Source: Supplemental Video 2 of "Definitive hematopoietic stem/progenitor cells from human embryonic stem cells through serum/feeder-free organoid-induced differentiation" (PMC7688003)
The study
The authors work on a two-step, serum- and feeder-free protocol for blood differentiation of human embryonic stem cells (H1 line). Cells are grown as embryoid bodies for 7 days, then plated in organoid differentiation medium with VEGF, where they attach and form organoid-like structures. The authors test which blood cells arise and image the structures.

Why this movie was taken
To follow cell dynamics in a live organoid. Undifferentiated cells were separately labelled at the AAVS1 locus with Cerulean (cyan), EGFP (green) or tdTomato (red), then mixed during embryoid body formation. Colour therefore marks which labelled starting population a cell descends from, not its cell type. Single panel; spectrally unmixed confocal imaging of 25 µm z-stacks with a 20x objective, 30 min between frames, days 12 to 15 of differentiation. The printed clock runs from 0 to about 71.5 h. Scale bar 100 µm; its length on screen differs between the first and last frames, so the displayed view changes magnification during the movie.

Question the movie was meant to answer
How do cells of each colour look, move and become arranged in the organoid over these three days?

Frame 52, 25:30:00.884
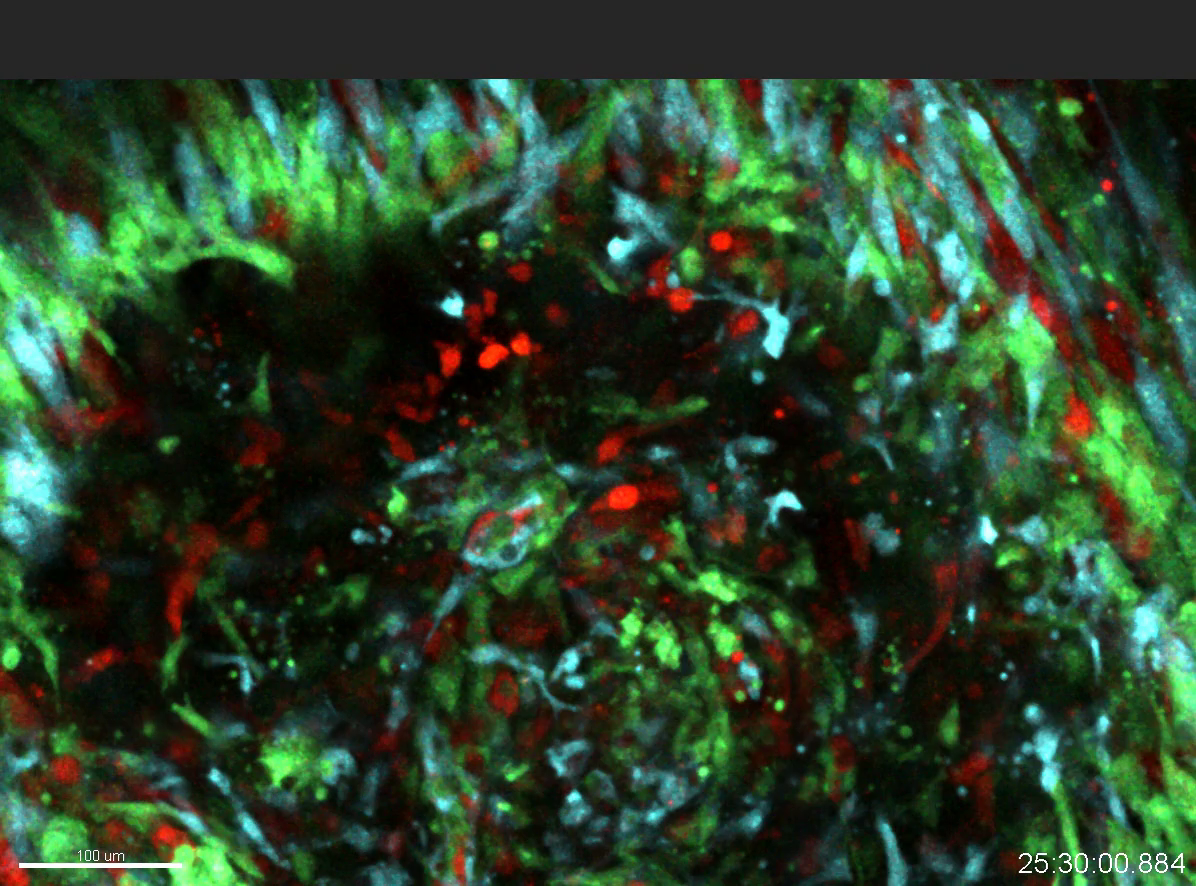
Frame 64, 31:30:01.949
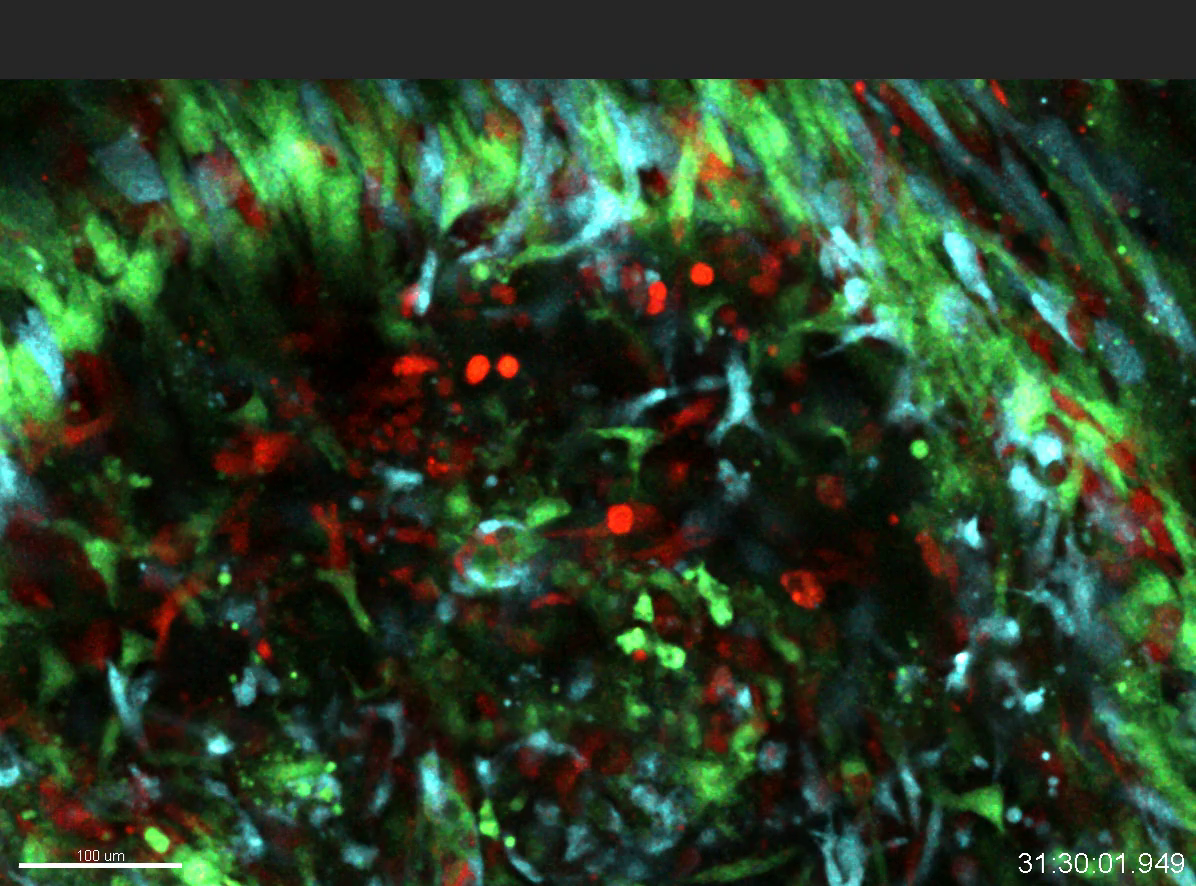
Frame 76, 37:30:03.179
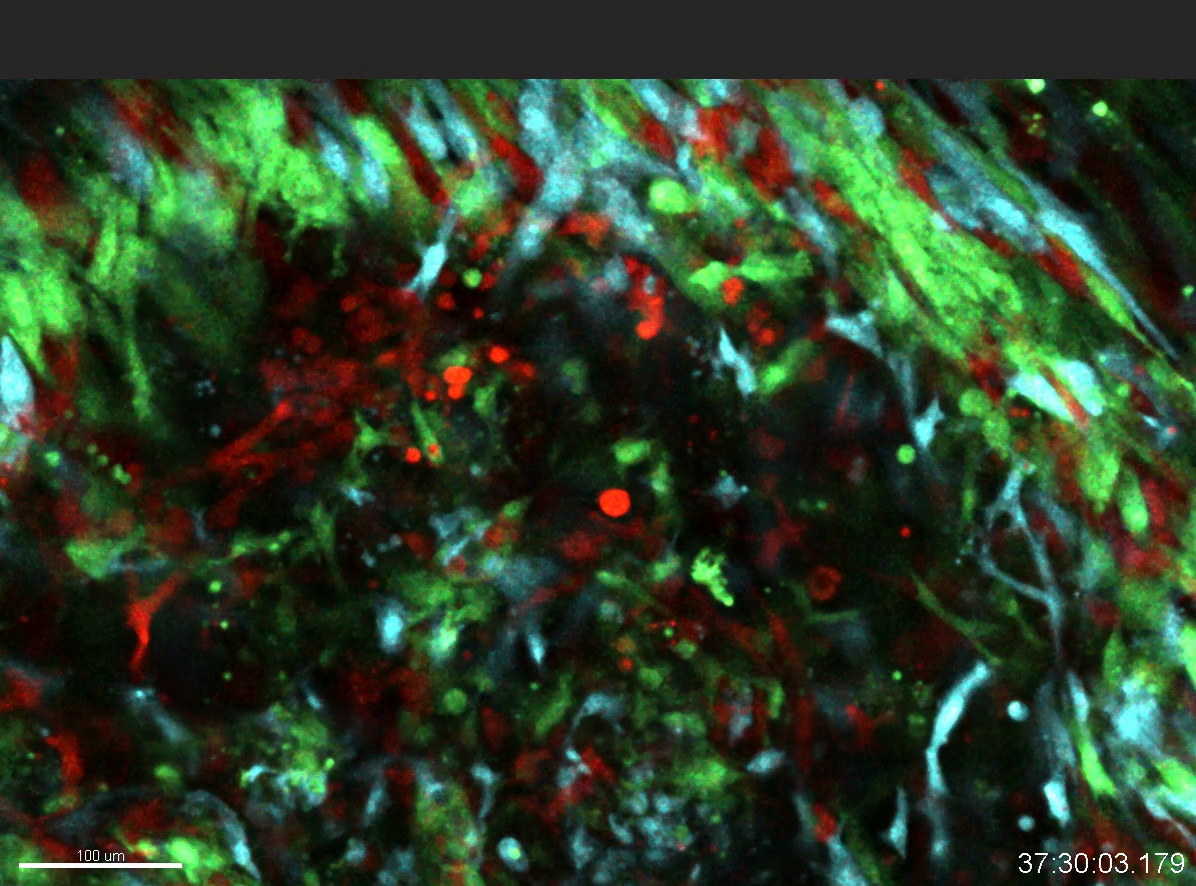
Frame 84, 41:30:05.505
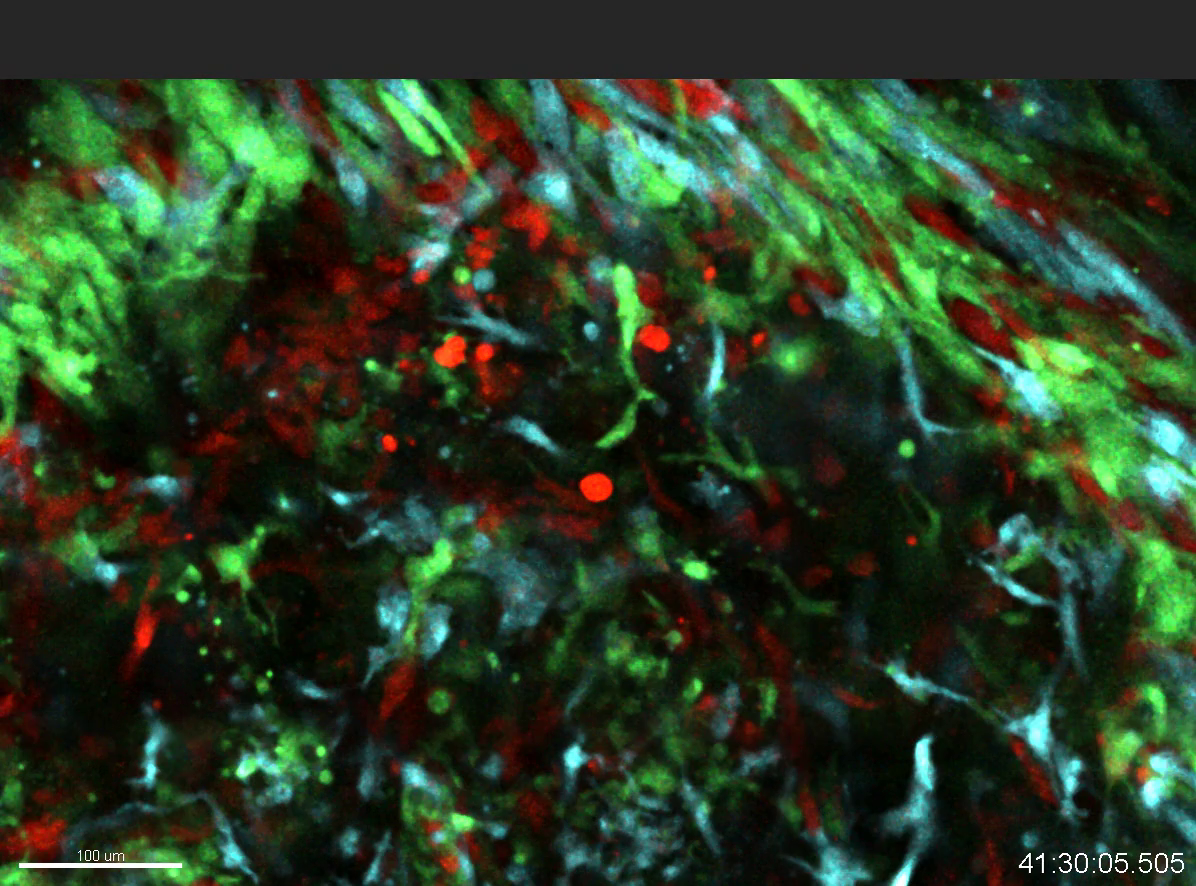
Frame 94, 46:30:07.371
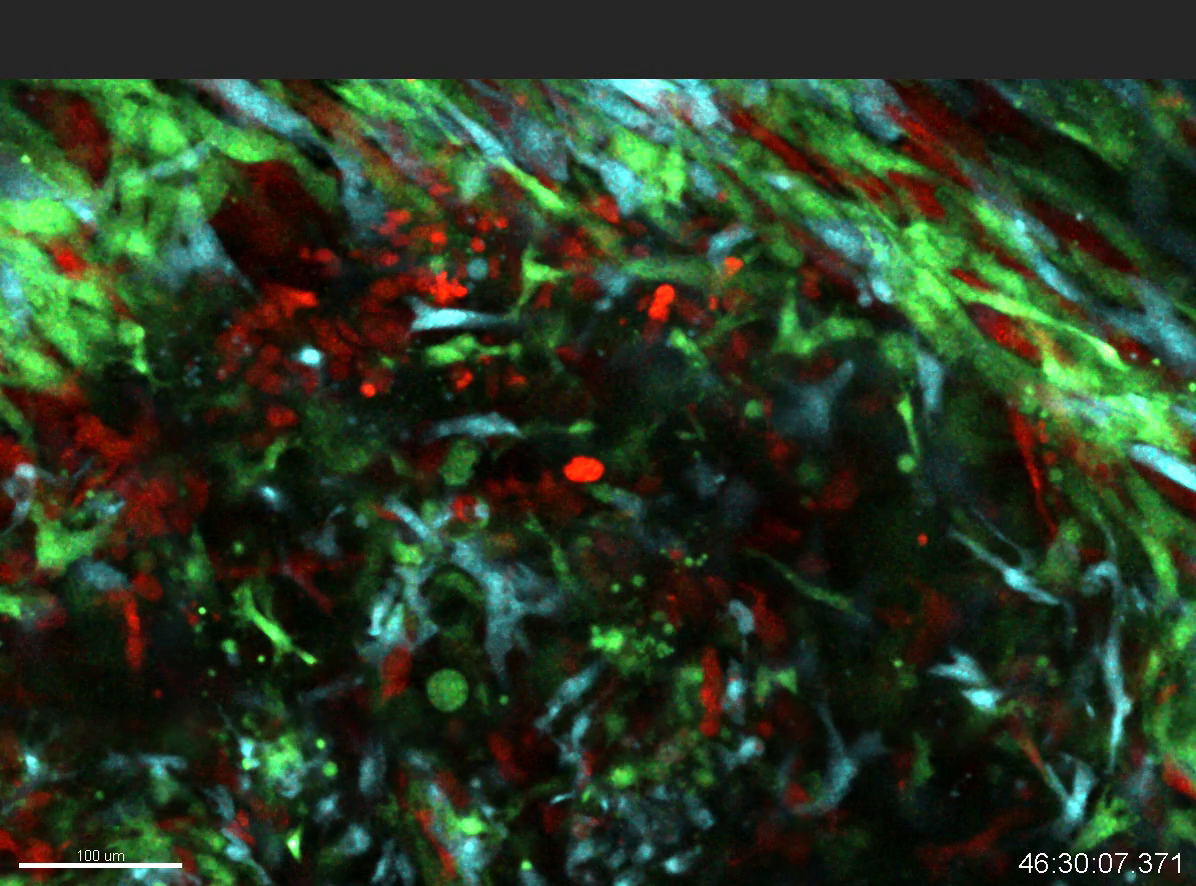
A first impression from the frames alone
One large, bright tdTomato cell stays almost in place for more than a day, then unfolds into a thick rod and sheds a small body. Seen: neighbours repeatedly crawl and change shape, while this cell remains compact from about 22 to 59 h and moves little. It buds at 60 h, becomes an S and then a curved rod by 62 h, and later becomes a dumbbell with a separate small body beside it. It recovers from brief lobing at 42.5 h. Its delay is far longer than mitosis. Inference: candidates are a megakaryocyte-like cell, a macrophage, a stalled or polyploid cell, or slow death.

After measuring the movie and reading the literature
One round cell waits, unfolds, then sheds pieces
In one blood-forming organoid grown from human stem cells, one bright red cell stayed nearly round for about a day, unfolded within three hours into a thick rod, kept that shape for several hours and then pinched off small pieces; what kind of cell it is, and whether it was dying, was not tested and cannot be read from the movie.

The movies carry no nuclear, death, membrane or lineage marker, so the identity and fate of this cell cannot be tested. What can be shown is a sequence of shapes in one cell of one organoid.

From about 34 to 59.5 h a bright red cell above the core is a smooth ball or oval, about 18 um across. The earlier part claimed by the first reader is less clean: at 21.5-29.5 h the cell is oval, tailed and once lobed, and it jumps about 12 um at 33 h. The still phase is thus about 25 h, not the full span from 22 h. The cell moves 49 um in view, about 20 um relative to tissue.

At 42.5 h it is covered in lobes for one frame and round again in the next. At 60 h a bud appears, and by 62.5 h the ball has become a rod about 42 by 12 um. Volume before and after agrees to within about 20%, with ratios from 0.81 to 1.15 depending on threshold and view; this argues against two overlapping cells but does not prove constancy. The rod thins, and from 67 h carries bulbs and at least one detached body.

Video 3 is the same organoid and the same cell: it confirms lobing and unfolding but is no repeat. The cell fades there while its peak red in Video 2 stays high, so the late loss is better explained by movement in depth than by leakage. No other compact object lasted 20 h by one rule (1 of 206 tracks in Video 2, 1 of 1,692 in Video 3, both this cell). Two other large red cells were followed by eye; neither made a rod.

The cause is open. A green cell 75-78 um away breaks into beads over about 14 h, which suggests slow decline by inference. Against that, the red cell stays bright and recovers from lobing, and a second red cell carries small bodies for hours and persists. I give slow decline 35%, a living macrophage-like cell squeezing free 33%, a megakaryocyte-like cell 15% and a stalled dividing cell 8%. Dying monocytes with beads (PMC4490561) are the nearest known result; only order and timing differ.

The source text and Fig. 5 do not mention it; Supplementary Figure 4 was unavailable. It is a real but single anecdote.

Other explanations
Living motile blood cell (macrophage- or monocyte-like) released from a tight pocket into a narrow space, about 33%, in practice level with the leader. For: bud first, then contents pass through a neck into a rod with round ends; reversible blebs; red protein retained; amoeboid monocytes in channels are described (PMC11068741, abstract only). Against: almost no net travel after unfolding; thinning and pieces at the end; the channel is not visible; no sign of swallowed green material. Cell B of Video 3 stays near one spot for tens of hours among debris, but makes tails and tapers rather than a rod, and shrinks late, so it supports long residence only.
Megakaryocyte-like cell making a large protrusion, about 15%. For: long wait, thick extension, bulbs, bodies. Against: 18 um is small; the entire cell becomes the rod; few pieces; no CD41 or CD42b in the antibody list; TPO named only in the later red-cell step.
Mitotic arrest, slippage or a stalled polyploid cell, about 8%. Against: oval excursions, lobing, no furrow; cell C shows that a division-like split takes one or two frames here.
Overlap of two cells, re-adhering stroma or artefact, about 4%. Against: two views agree; rod volume not doubled; no spreading at the end; no zoom change.
None of these, about 5%.

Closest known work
Nearest opened: PMC4490561 (passages): dying monocytes form bead-carrying protrusions that shear off. Same: ends in bulbs and detached bodies. Differs: many thin strings within hours; here one thick rod after about a day of rounding. What is left as new is only the order and timing in one cell.
PMC6211653 (opened, passages): mouse marrow megakaryocytes push protrusions thicker than 3 um into vessels. Same: thick extension. Differs: identified cells, in vivo, vessel entry.
PMC8063926 (opened, passages): megakaryocytes enter sinusoids as large protrusions; same limits.
PMC11186502 (opened, passages): proplatelets form only in G1; not testable here without DNA or tubulin.
PMC11068741 (abstract only): monocytes move by blebs in channels; same rounded ends, but real travel.
Seven searches returned no description of this sequence in a blood organoid; that is absence from titles and abstracts only.

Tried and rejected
Video 3 as a replicate: rejected, same organoid and same cell. Cell C as a second example: it splits in two and does not make a rod. Cell B as a second example: it tapers, grows tails and shrinks. Nuclear gap or swallowed green material in the green channel: saturated-pixel green 51-57, within the range 37-115 of other red cells. First rod volume from the distance transform was lower than the ball; replaced by slice-summed volume, which proved threshold-dependent, so constancy is claimed only to about 20%. Late red loss as leakage: not supported in Video 2. Death lowered from 45% to 35% after checks.

